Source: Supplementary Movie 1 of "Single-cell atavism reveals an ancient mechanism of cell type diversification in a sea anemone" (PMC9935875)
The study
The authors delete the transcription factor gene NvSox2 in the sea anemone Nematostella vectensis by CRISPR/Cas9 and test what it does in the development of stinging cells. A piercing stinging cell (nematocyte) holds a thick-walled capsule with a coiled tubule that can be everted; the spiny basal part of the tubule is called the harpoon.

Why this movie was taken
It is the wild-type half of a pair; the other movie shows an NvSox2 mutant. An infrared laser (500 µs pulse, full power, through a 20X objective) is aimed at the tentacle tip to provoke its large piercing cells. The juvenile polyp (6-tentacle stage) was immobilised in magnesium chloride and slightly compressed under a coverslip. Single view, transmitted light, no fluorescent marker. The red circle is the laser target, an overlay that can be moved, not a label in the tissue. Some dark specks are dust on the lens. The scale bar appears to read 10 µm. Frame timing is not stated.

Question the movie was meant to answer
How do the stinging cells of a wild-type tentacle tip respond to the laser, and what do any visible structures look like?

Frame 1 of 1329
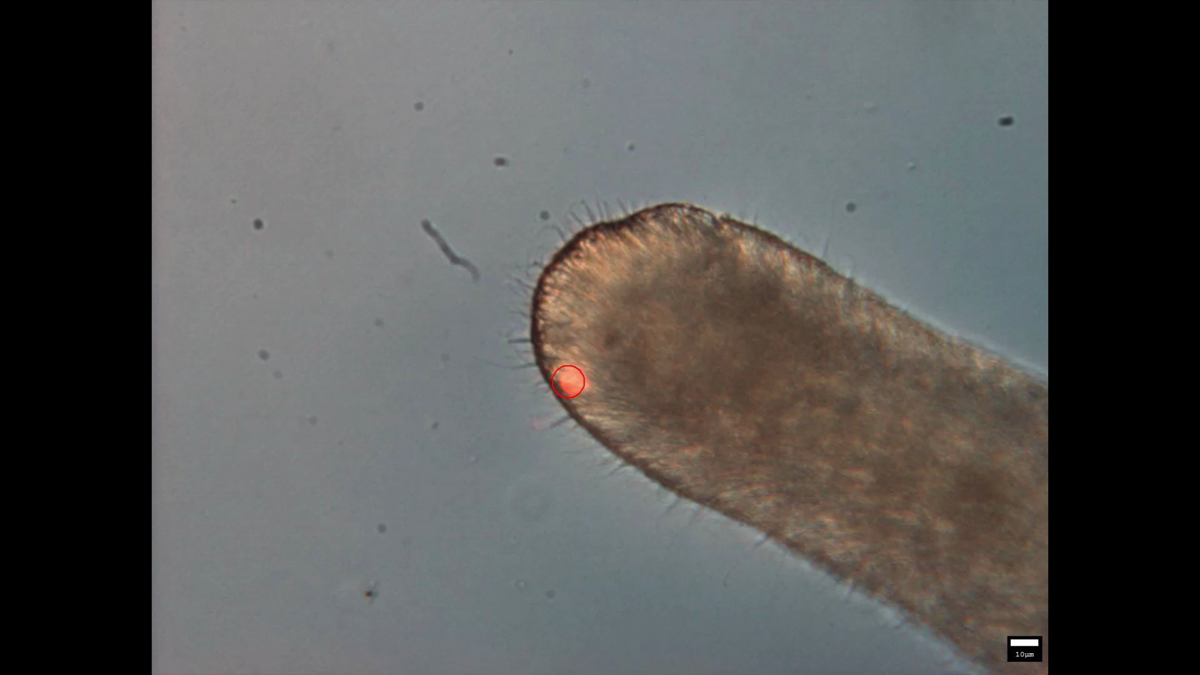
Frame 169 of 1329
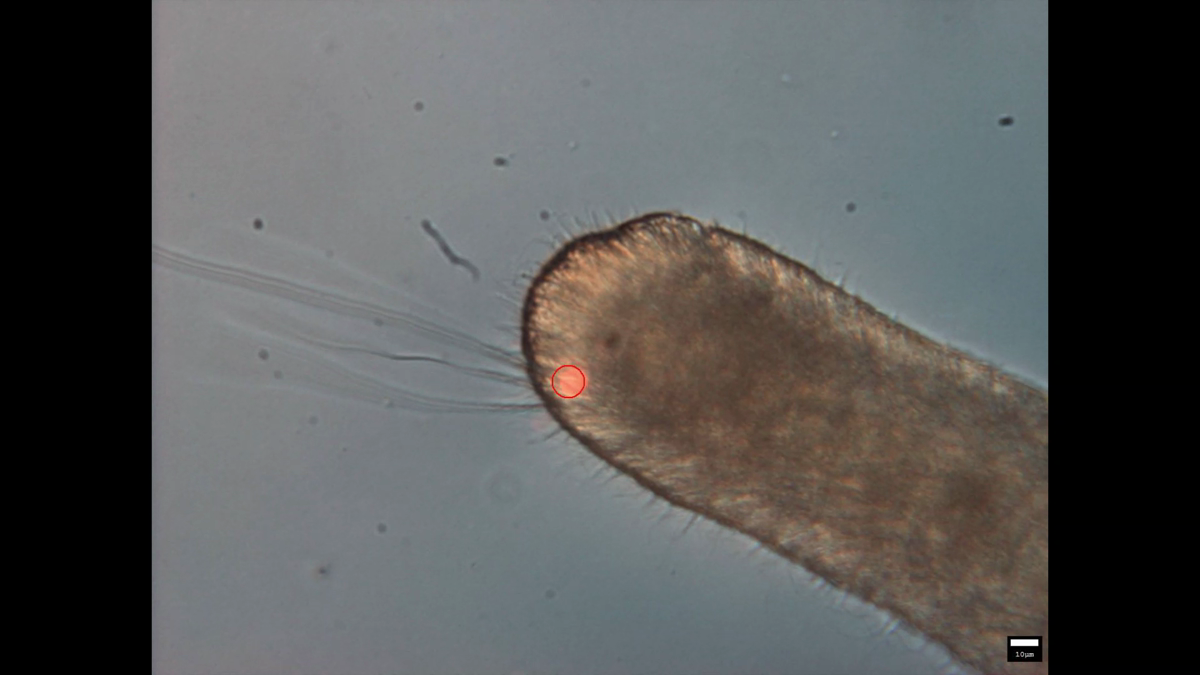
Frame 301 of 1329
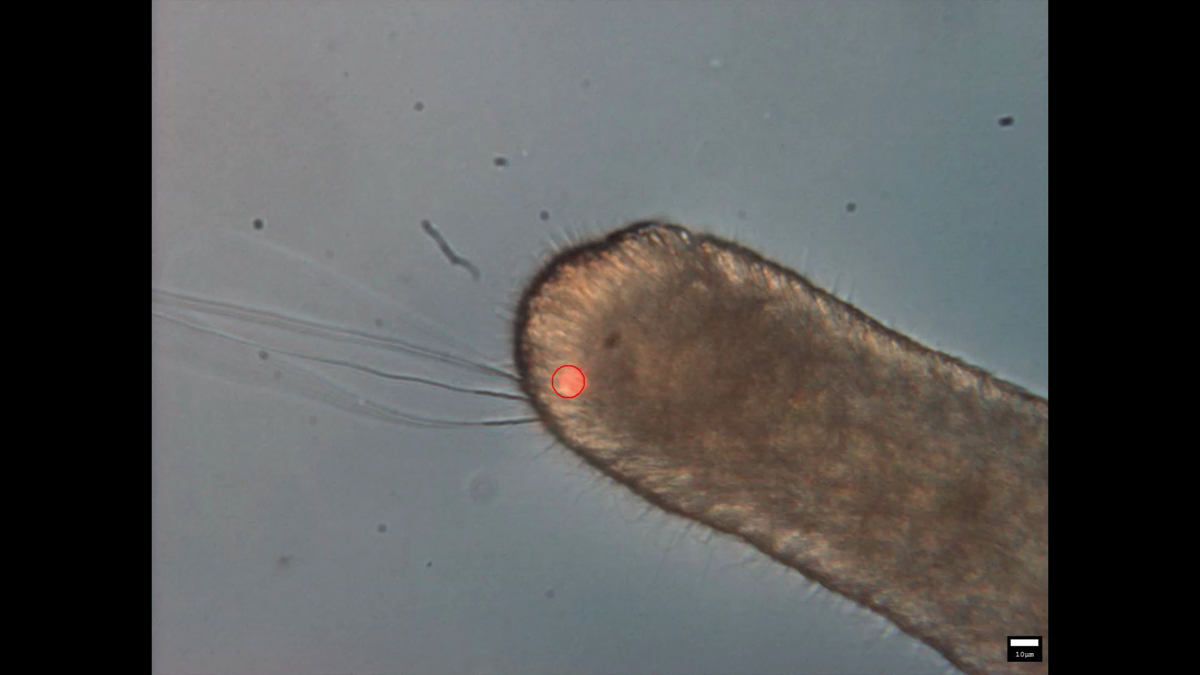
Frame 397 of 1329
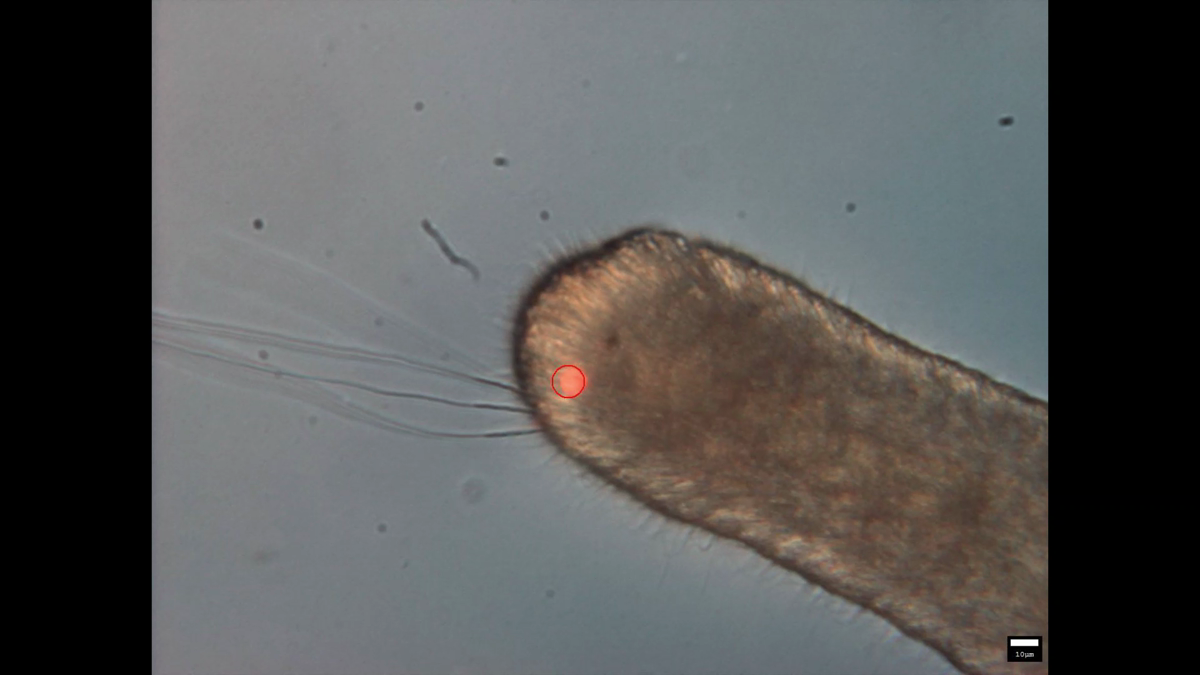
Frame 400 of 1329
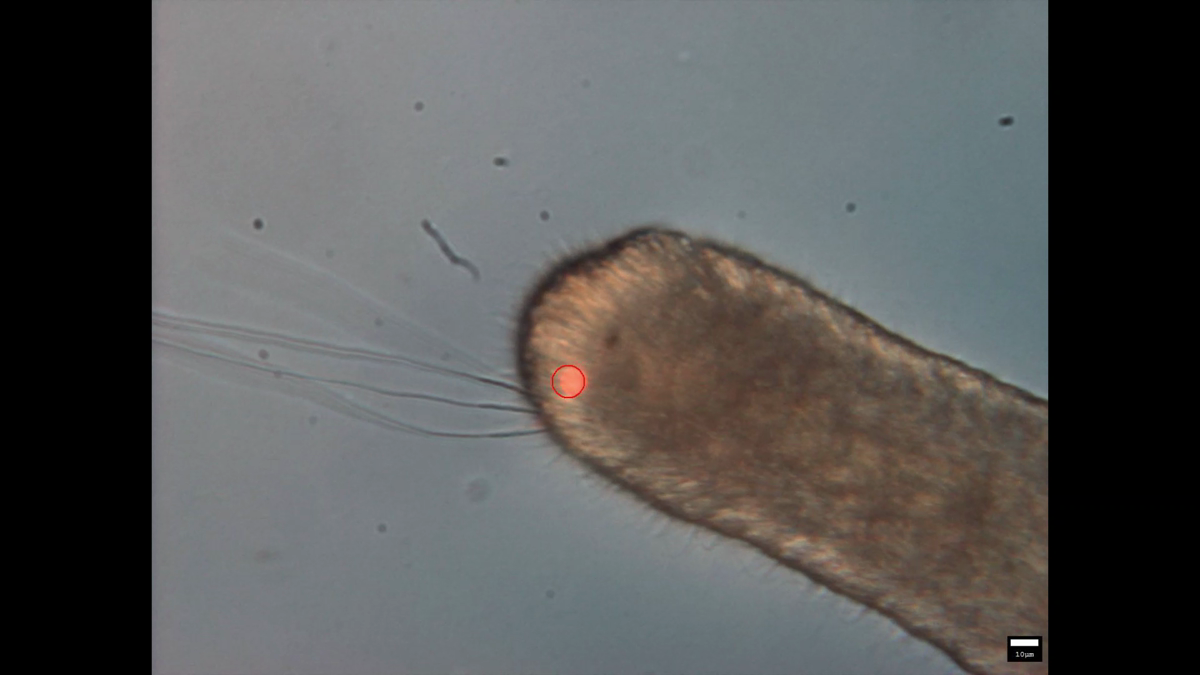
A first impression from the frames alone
One tubule everts in two stages, pausing at about 20 µm before a thin curved continuation grows from its end. Seen: this tubule shoots out about 20 µm by frame 79, barely lengthens while its end bends, then from about frame 130 a thinner continuation grows, curls (frame 152) and straightens beyond 100 µm by frame 169. Neighbours show no such pause. Established: the shaft everts first and the tubule then passes through it (PMC9205923). Inference: the pause falls where the shaft would give way to thin tubule, so eversion may have a separable second step that can stall and restart without total loss of pressure.

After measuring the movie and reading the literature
Some sting threads stall, then shoot on
After laser firing, three sting threads (one of three followed in a normal anemone's first burst, both of two in a mutant) halted or crept when about as long as their stiff spiny base and later pushed out more of the thin part.

First, what could not be tested: there is no focal stack, no known frame rate and no record of laser pulses, so the cause of any restart is open, and the wild-type thread cannot be fully cleared of a focus artefact.

A stinging capsule turns a thread inside out: a stiff spiny harpoon first, then a long thin tubule. In the wild-type movie, 1 of 3 threads followed in the first burst stopped at about 20 µm (frames 79-88), reached 26 µm by 109, and from 130 to 157 lengthened from 26 to 43 µm before leaving the crop. The upper neighbour did not pause; the lower could not be resolved. Between 112 and 127 the end bends toward the viewing axis and the later curl is blurred, so part of the apparent growth may be swinging into focus. Against a wholly hidden tubule, the thread ends abruptly at frame 88 while its neighbour's tubule, similarly defocused, stays visible.

In the mutant movie 2 of 2 discharges stalled in focus. One reached 20.5 µm, crept to 33.9 µm over about 245 frames and then jumped to about 50 µm, though its tip blurs at the jump. The other reached 18.9 µm, crept to 26 µm and jumped to 60 µm within ten frames. Repeated frames do not explain this.

Harpoon ends, read from the drop in thread darkness, lie at 16.5 µm (wild type), 28.5 and about 21 µm (mutants). In 3 of 3 threads renewed advance began about 4-9 µm beyond. Other measurements speak against a switch at that junction: slowing began before the harpoon end in 2 of 3 threads and after it in 1, and the only thread followed further stalled again at about 60, 68 and 76 µm. I therefore read general stop-and-go eversion, perhaps with extra resistance near the transition. That cause is inference. The restart shows that drive remained or was renewed, not which kind.

The mutant threads show that stalls happen in that genotype; they say nothing on how often wild-type threads stall, for which I have one case.

Fig. 5d-f marks and measures harpoons, and its legend notes incompletely discharged mutant tubules, but no timing was found in the text read. The Supplementary Information PDF was not opened. PMC9205923 already describes separate phases, partly everted threads and repeated relaxation and refilling. What remains is a length-time record of three stalling threads: a new case of a known kind.

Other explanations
1) Wild-type distal tubule already out but out of focus or along the viewing axis (~25% for that thread). For: end-on dark tip at 118-127, distal blur, sudden trace at 160, and other threads so defocused that they are nearly invisible. Against: at frame 88 the thread ends abruptly with constant fringe spacing, while the neighbour's thin tubule stays visible; the faint streaks stay put while this thread moves. Mutant tips are sharp and blunt during their stalls.
2) A discrete second step at the junction (~20%). For: 3 of 3 stalled threads resumed a few µm past the harpoon end, at different harpoon lengths. Against: onset does not match the junction in any consistent way, repeated later stalls in 1 of 1 thread, and no pause in the wild-type upper neighbour.
3) Tip held by coverslip or debris, then freed (~15% wild type). For: compressed mount, strong bending. Against: mutant tips creep freely in focus; glass is invisible, so not excluded.
4) Another laser pulse restarted the threads: untested, because pulses are not marked.
5) Repeated video frames (<2%): checks speak against it.
6) Mutant-specific incomplete discharge: may explain the two mutant threads, since the paper notes mutant tubules did not fully discharge; it cannot explain the wild-type one.

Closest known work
Nearest: PMC9205923 (opened in passages). Nematostella firing is divided into shaft discharge, shaft eversion and tubule eversion; partly everted threads are imaged; a shaft-tubule connector is proposed to start tubule eversion; relaxation and refilling repeat 'until the tubule is fully elongated or reaches an obstacle'. Same: separate phases, partial eversion, repeated advance. Left as new: length-against-time for single threads that stall near harpoon length and advance again (3 threads). Its supplementary movies 10 and 11 were not seen and may already show this. PMC9935875 (source, opened): same cells, incomplete mutant tubules, no kinetics found. PMC5566210, PMC3944512, PMC3145756 (opened by keyword): no pause found. PMC5064783 (not opened; high-speed video of myxozoan tubules): a lead. Older Hydra and Corynactis high-speed work: recalled only, untested.

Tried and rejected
Automated tracing of the wild-type thread failed: defocus fringes and neighbours broke the mask. The idea that the faint defocused streaks are its hidden distal part was rejected because they persist unchanged while it moves. Mutant thread 1 after frame 326 scatters between 39 and 57 µm because of blur and lens dust, so no later steps are read from it. Real time could not be recovered from frame differences. Two scripts crashed and were repaired. The claim that the pause length equals the harpoon length was dropped.

